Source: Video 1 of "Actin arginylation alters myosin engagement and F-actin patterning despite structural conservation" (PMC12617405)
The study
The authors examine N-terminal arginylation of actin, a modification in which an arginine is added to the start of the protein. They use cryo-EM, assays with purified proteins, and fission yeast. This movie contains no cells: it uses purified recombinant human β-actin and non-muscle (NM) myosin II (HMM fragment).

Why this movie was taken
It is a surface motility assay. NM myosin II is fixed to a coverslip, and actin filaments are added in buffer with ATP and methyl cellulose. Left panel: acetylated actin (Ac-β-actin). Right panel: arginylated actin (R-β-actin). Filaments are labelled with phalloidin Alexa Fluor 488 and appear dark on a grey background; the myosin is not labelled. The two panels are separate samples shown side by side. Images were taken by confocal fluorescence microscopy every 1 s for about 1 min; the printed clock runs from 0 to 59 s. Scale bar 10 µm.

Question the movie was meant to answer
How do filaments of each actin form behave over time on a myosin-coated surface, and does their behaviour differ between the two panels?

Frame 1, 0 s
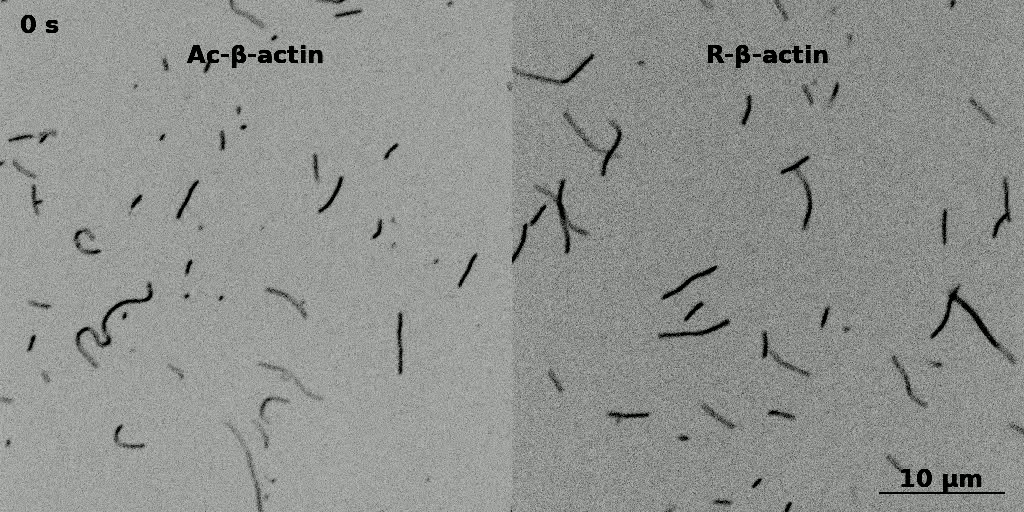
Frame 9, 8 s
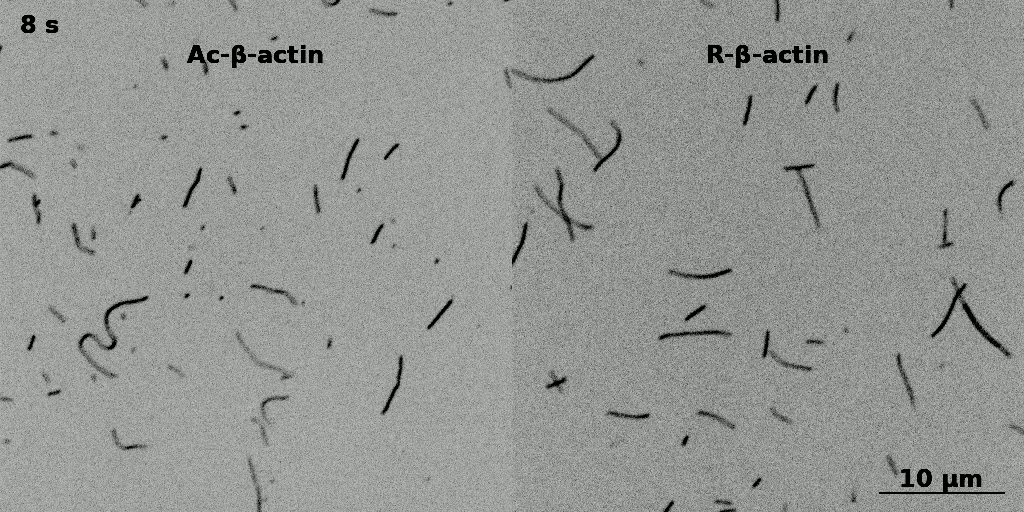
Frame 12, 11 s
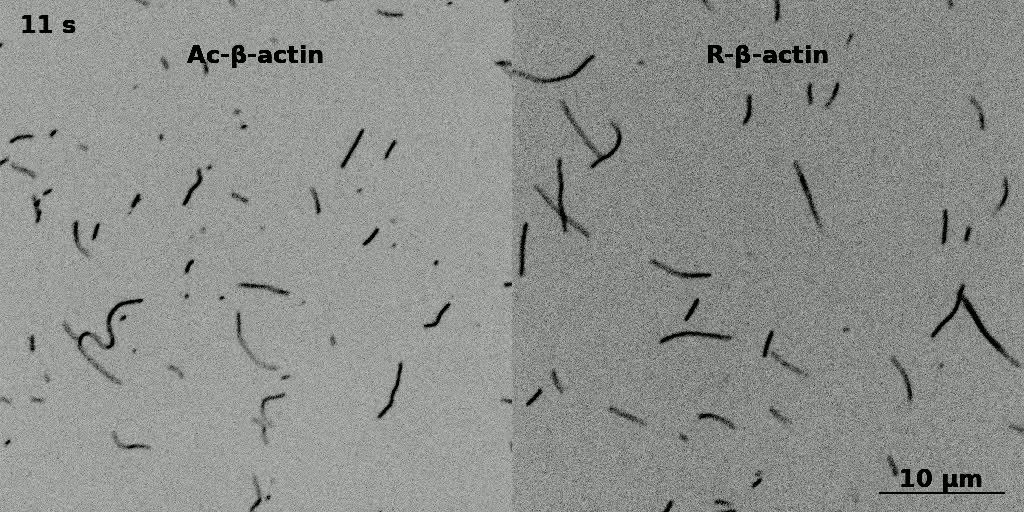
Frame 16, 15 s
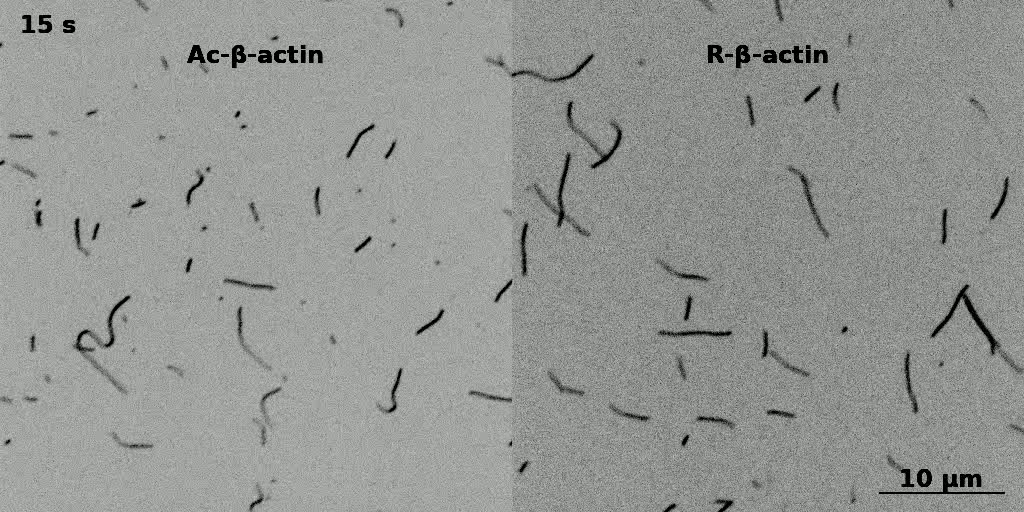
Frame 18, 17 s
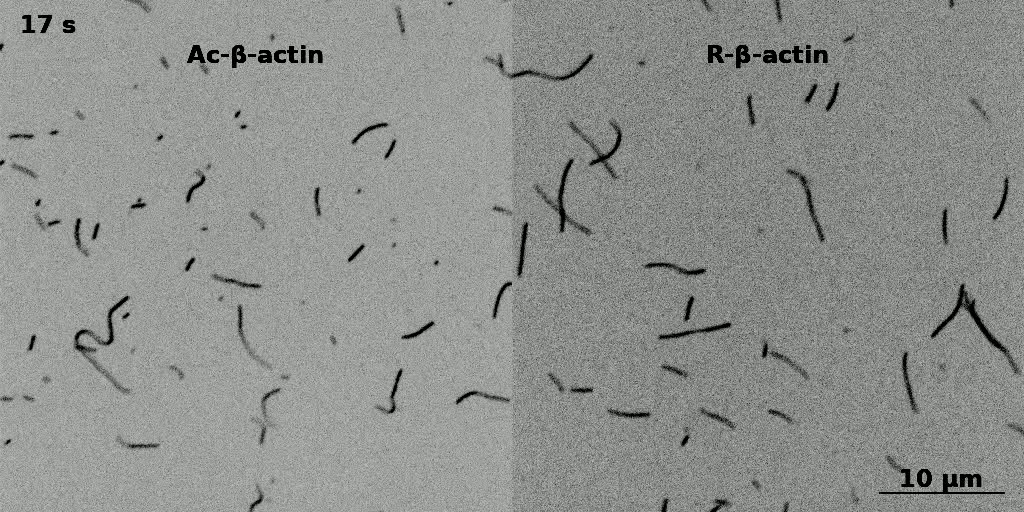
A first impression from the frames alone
Arginylated filaments stay over one point yet slide back and forth through it, like a thread in a loose ring. Seen: 23 of 25 longer arginylated filaments still cover a nearly fixed point after a minute. Some also slide lengthwise over that point and come back: the upper trio member shifts almost 2 µm by about 45 s and lies close to its starting place at 59 s. Inference: a rigor-like head gripping one subunit would allow pivoting but not micrometre-scale sliding. A contact that confines sideways motion while allowing axial diffusion fits better. One candidate is a weakly bound, non-stroking actin-myosin state favoured by the altered N-terminus. Other candidates are several transient contacts or electrostatic sticking to the coated glass. The notes describe tethering and diffusion separately; the combination may identify the contact.

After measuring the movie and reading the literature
One filament slides; most neighbours only pivot
Of 15 well-separated arginylated actin filaments followed for up to a minute, 14 swing about a nearly constant spot on themselves and only one slides back and forth over micrometres, about as fast as free filaments do; whether a loose contact guides it is unresolved.

The first reader proposed that most long arginylated filaments stay over one point yet slide through it, suggesting a loose, weak contact. The cause cannot be tested here: myosin is unlabelled and there is no myosin-free, inhibitor or salt control.

The group claim does not hold. Of 15 well-separated filaments tracked (a sixteenth looks like two touching filaments), 14 keep a nearly constant pivot along their own length: offset sd 0.09-0.18 µm, about measurement error. A long-lived attachment explains them, although several creep slowly and two end more than 0.5 µm from their start. Most are short; of three clean filaments over 4 µm, one slides.

That one, the upper trio member, slides about 4.3 µm at constant length with repeated reversals. Motion is unbiased and diffusive, about 0.13 µm²/s, unlike gliding near 0.1 µm/s. A crowded filament on the left also slides about 3 µm with small reversals, less securely traced.

Is the slider guided by a contact? The evidence is split. Against one ring for the whole minute, its extreme positions share only a tip, and its best common point moves about 1.9 µm between halves. A straight-rod shuffle of its own steps makes equally good common points (p 0.2-0.43). Four free filaments in the field have axial steps that, scaled by hand for length, match it, so no axial friction is visible. It also dims as a whole mid-movie, as if lifted. For a contact, all its contours from 30 to 59 s pass one point within 0.03 µm rms while it slides about 3.3 µm, and its sideways steps are smaller than most free filaments'. The shuffle ignores bending, so it cannot cancel this; the point was chosen afterwards, so the tightness cannot settle it either. A curved-contour null was not run.

I favour changing, low-friction contacts (about 45%) only slightly over free diffusion caged by methylcellulose (about 40%).

The paper describes and counts wobbling and detachment, not axial diffusion. Its authors speculate that the negative tail helps loose anchoring in the weak state; a weak state favoured by arginylation would run the other way. The nearest other work shows loosened filaments on myosin II and axial diffusion of a different motor. What remains new is one clear sliding filament, possibly two, in a single chamber. The same assay without myosin would decide.

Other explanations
1. No contact: free axial diffusion near the surface with methylcellulose caging, about 40%. For: four free R filaments take axial rms steps of 0.62-0.94 µm at moment lengths 1.7-2.6 µm; hand scaling by length gives about 0.4-0.6 µm, and the slider shows 0.52-0.53. Common point no better than the straight-rod null. Whole contour dims together at 22-28 s. Against: passing within 0.03 µm rms of one point for 30 s, and transverse steps of 0.08-0.12 µm against 0.15-0.67 µm for the free ones. One of four free filaments has a transverse-to-axial ratio (0.17) inside the slider's range (0.15-0.23), so this is not decisive.
2. One loose ring all minute, about 5%. Against: the two extremes share only a tip, and the best point shifts.
3. Rigid single-subunit pin for the slider, below 2%: excluded by the slide. For the other 14 it remains adequate, with slow creep in a few.
4. Myosin-driven gliding of the upper trio member, below 2%: zero mean, reversals, steps to 1.3 µm in 1 s against speeds near 0.1 µm/s. The left-cluster filaments may include gliding.
5. Focus artefact, below 2%: constant length, both ends move.
6. Electrostatic sticking to glass or BSA: untested, included in the 45%.
Arginylation-specific effect: untested. Acetylated filaments were tracked and mostly show directed movement, but were not scored for back-and-forth sliding.

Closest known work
Nearest opened: PMC12617405, the same movie, reporting wobbling and detachment. What is left as new is small: separating material pivots (14 of 15) from axial Brownian sliding (1 of 15) and its diffusion constant.
PMC9610768 (opened, passages): actin with Rng2CHD on Dictyostelium myosin II slides sideways and detaches, attributed to low weak-binding affinity; similar loosening, different cause, no axial diffusion about a point in the passages read.
PMC3180451 (opened, passages): myosin V diffuses in one dimension on microtubules, D up to 0.226 µm²/s; motor-mediated axial diffusion of similar size, different filament, single motors.
PMC2443286 (opened, passages): methylcellulose slows Brownian motion and makes actin solutions more elastic; same additive, bulk rheology.
PMC5524339 (opened, passages): long-bound mutant myosin gives intermittent movement; methylcellulose supports sliding when surface interaction is weak.
PMC6494787 (opened, passages): non-functional heads compromise motility, relevant to pins.
PMC6050972 (opened, Methods passage only): blebbistatin motility assay, nothing on this point found.
PMC7175421: search result only. Dynein-microtubule diffusion is recalled from memory; search 23 did not return it.

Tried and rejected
Drift and repeated frames: clean. Focus-end artefact: rejected by conserved length. Sliding as a general property: rejected, 1 of 15, though only three clean tracks exceed 4 µm. One point for the whole minute: rejected. Straight-rod shuffle: slider p 0.2-0.43; 12 of the 14 non-sliders p of 0.03 or less, two at p=0.13; it has not been shown to detect a sliding ring. Curved-contour null: not run, call limit. Threshold tracking of the vertical cluster filament failed. Short filament at the T junction: by eye only, any slide about 1 µm or less, not scored. Ten searches gave no direct match.

